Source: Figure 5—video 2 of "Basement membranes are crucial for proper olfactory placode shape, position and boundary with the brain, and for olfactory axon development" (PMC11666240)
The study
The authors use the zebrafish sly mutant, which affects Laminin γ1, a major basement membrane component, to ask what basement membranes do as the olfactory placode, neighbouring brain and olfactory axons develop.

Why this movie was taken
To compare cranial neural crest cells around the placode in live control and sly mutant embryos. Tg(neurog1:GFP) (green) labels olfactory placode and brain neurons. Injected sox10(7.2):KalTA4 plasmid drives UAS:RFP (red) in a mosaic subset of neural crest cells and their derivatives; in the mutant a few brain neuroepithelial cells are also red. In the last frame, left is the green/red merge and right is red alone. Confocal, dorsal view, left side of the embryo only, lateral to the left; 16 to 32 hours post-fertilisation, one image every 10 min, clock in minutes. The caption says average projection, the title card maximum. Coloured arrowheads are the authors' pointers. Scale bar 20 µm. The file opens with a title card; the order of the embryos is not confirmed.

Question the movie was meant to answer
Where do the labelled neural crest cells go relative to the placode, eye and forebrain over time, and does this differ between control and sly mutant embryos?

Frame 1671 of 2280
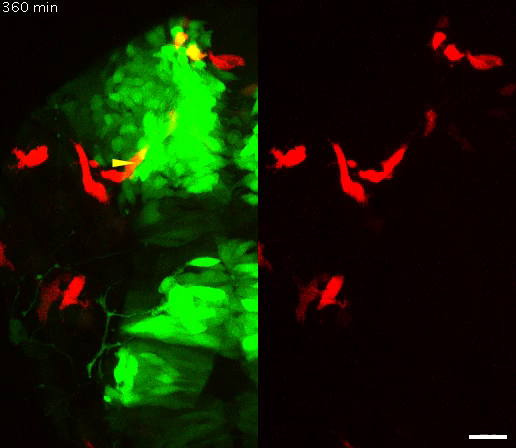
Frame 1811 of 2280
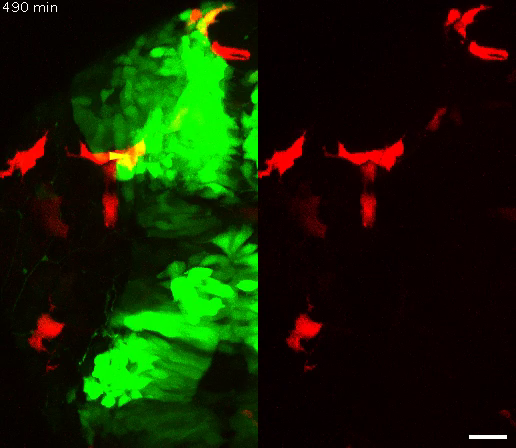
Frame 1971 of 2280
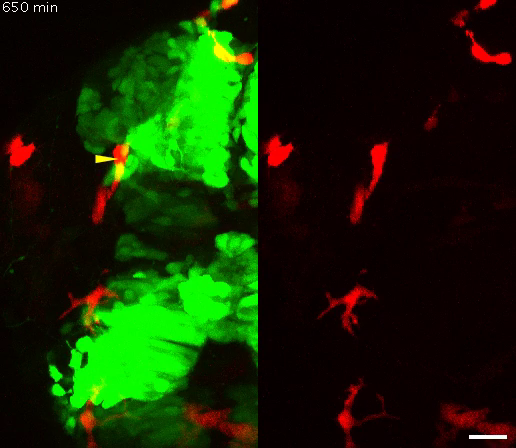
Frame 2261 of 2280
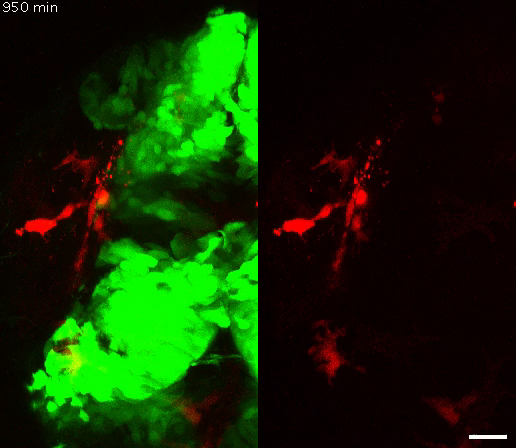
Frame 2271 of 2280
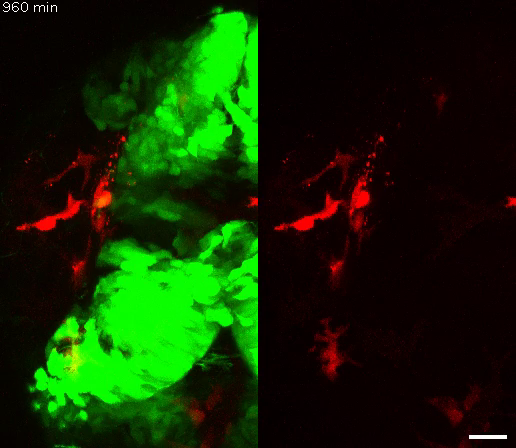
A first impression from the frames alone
Crest cells converge on a fragmenting crest cell and may be clearing its debris. After the yellow-marked cell becomes beaded and breaks up at about 750–770 min, three other labelled cells turn toward the site. The cell behind stretches forward among the puncta, the branched cell at the posterior brain's edge joins the column, and the lateral cell, after retreating, extends a long process toward it. By 950–960 min a bright compact body lies at the head of the column with puncta ahead of it. Migrating neural crest cells are known to engulf dead cells in zebrafish embryos, so debris could attract them and change their routes. If so, some late mutant movement would be a response to death rather than a direct effect of laminin loss. Attraction and engulfment are inferred. Chance convergence in a shared corridor is the main alternative.

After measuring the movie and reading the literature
Crest cells gather near a dying neighbour
In one laminin-mutant zebrafish embryo a neural crest cell breaks into beads and both neighbours that could be tracked turn toward it at that moment, but only one keeps coming, along a path it was already using, and no clearing of the beads can be shown.

First, what is missing or went against my reading. This is one death in one mutant embryo. Uptake and cause cannot be tested in a saturated one-colour projection taken every 10 min. The only other death, in the control, is not a clean comparison. And both trackable neighbours did turn toward the dying cell as it beaded.

Seen: the marked crest cell between placode and brain is smooth to about 720 min, sheds a bead at 740, and is a puncta cloud by 770–790. The authors' caption already reports that one such cell dies. By the end several labelled cells lie beside the remains.

Did they come because of the death? The cell behind was already touching it by 650–660 min. The branched cell approached at 14.7 µm/h at 600–690 min, backed off at 9.2 µm/h, approached at 24 µm/h at 750–770, and later at 12.6 µm/h, close to its earlier rate. The lateral cell moved in at 33 µm/h at 750–770, then left at 20 µm/h while puncta were plentiful; only its process returns, at 950–960 min. A fourth cell was advancing beforehand and slowed. So 2 of 2 trackable cells turned toward the death, 1 of 2 kept coming, and 3 of 4 neighbours were in contact or on the route beforehand. Drift is under 3 µm. My preferred reading is a shared corridor plus contact behaviour: the branched cell's backstep coincides with the follower's rearward lobe. That link is inferred. A brief attraction at 750–770 min is not excluded.

Is debris cleared? Compact spots number 10 at 780 min, 4 at 860 and 13 at 960, so no lasting loss is seen. The process among puncta, and dark holes at 850–860 min, allow engulfment without showing it. The late compact body has no settled origin: the rear signal falls by 930 min and the body brightens only afterwards. A dim branched cell from about 910 min could be another phagocyte.

In the control, labelled cells further off stayed 41–51 µm away, but a red lobe or cell touched the fragmenting one and then broke up or merged with it.

Crest engulfment of debris around the zebrafish neural tube until 36 hpf is known from a review I opened; the original was not available. The source paper's only figure for this experiment gives positions. What is left as new is the site and a possible short response in one embryo. The wider idea, that late mutant routes reflect death rather than laminin loss, remains untested.

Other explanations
1) Dying cell or debris attracts neighbours: about 25%. For: 2 of 2 trackable cells turn toward it at 750–770 min (+24 and +33 µm/h); the branched cell continues; a review reports rapid crest responses to dying cells. Against: the lateral cell reverses at once; the branched cell's route and speed predate the death; one event.
2) Local engulfment by the adjoining follower, with or without attraction (not exclusive of the others): about 30%. For: puncta beside or on its process; dark holes in the upper red body at 850–860 min. Against: spot count is not lower at the end; puncta remain ahead of the column; both cells carry the same RFP; the holes may be blebbing.
3) Another phagocyte, such as a macrophage: about 15%. A dim branched red cell appears beside the puncta from about 910 min. It may equally be a dim crest cell. Unlabelled phagocytes are invisible.
4) Phototoxic or RFP/KalTA4-related death: possible, since control cells also fragment. This bears on the death only.
5) Drift, bleaching or splicing: unlikely for the convergence (under 3 µm drift). Projection overlap does limit any claim of contact or uptake.

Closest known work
Nearest opened: PMC10562931 (review; passages). It reports, citing Zhu et al. 2019, that migratory zebrafish crest cells respond quickly to dying cells and engulf debris around the neural tube until 36 hpf, some entering the spinal cord. Same: species, cell type, stage and proposed behaviour. Different: here a dying crest cell at the placode–forebrain boundary of a laminin mutant, with engulfment not shown. PMC6754278 (Zhu et al. 2019, the original): tried, not in the open collection. PMC11524473 (opened in passages): cites sox10-lineage cells as phagocytic but found no microglial debris in them at 4 dpf. PMC11666240 (source, opened): reports the death only. Left as new: only the location and the possible response, unproven.

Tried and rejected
Used: tracking and distances; drift-corrected approach rates over several windows and three site positions; spot counts in both embryos.
Withdrawn after recheck: (a) the control death as a clean 'no convergence' case, because a red lobe or cell touches it; (b) the claim that the late compact body is the follower's soma, because a check's head box missed the body and, measured correctly, the rear loss precedes the body's gain by about 20 min; (c) 'not supported' for attraction, because both trackable cells turned at 750–770 min.
Not usable: a saturated kymograph; total red in the debris box, which mixes debris with live cells. A check was a wrong paper id. Nine searches did not return Zhu et al.
Not possible here: uptake, acidification, caspase, ablation, 3D contact, and a repeat.

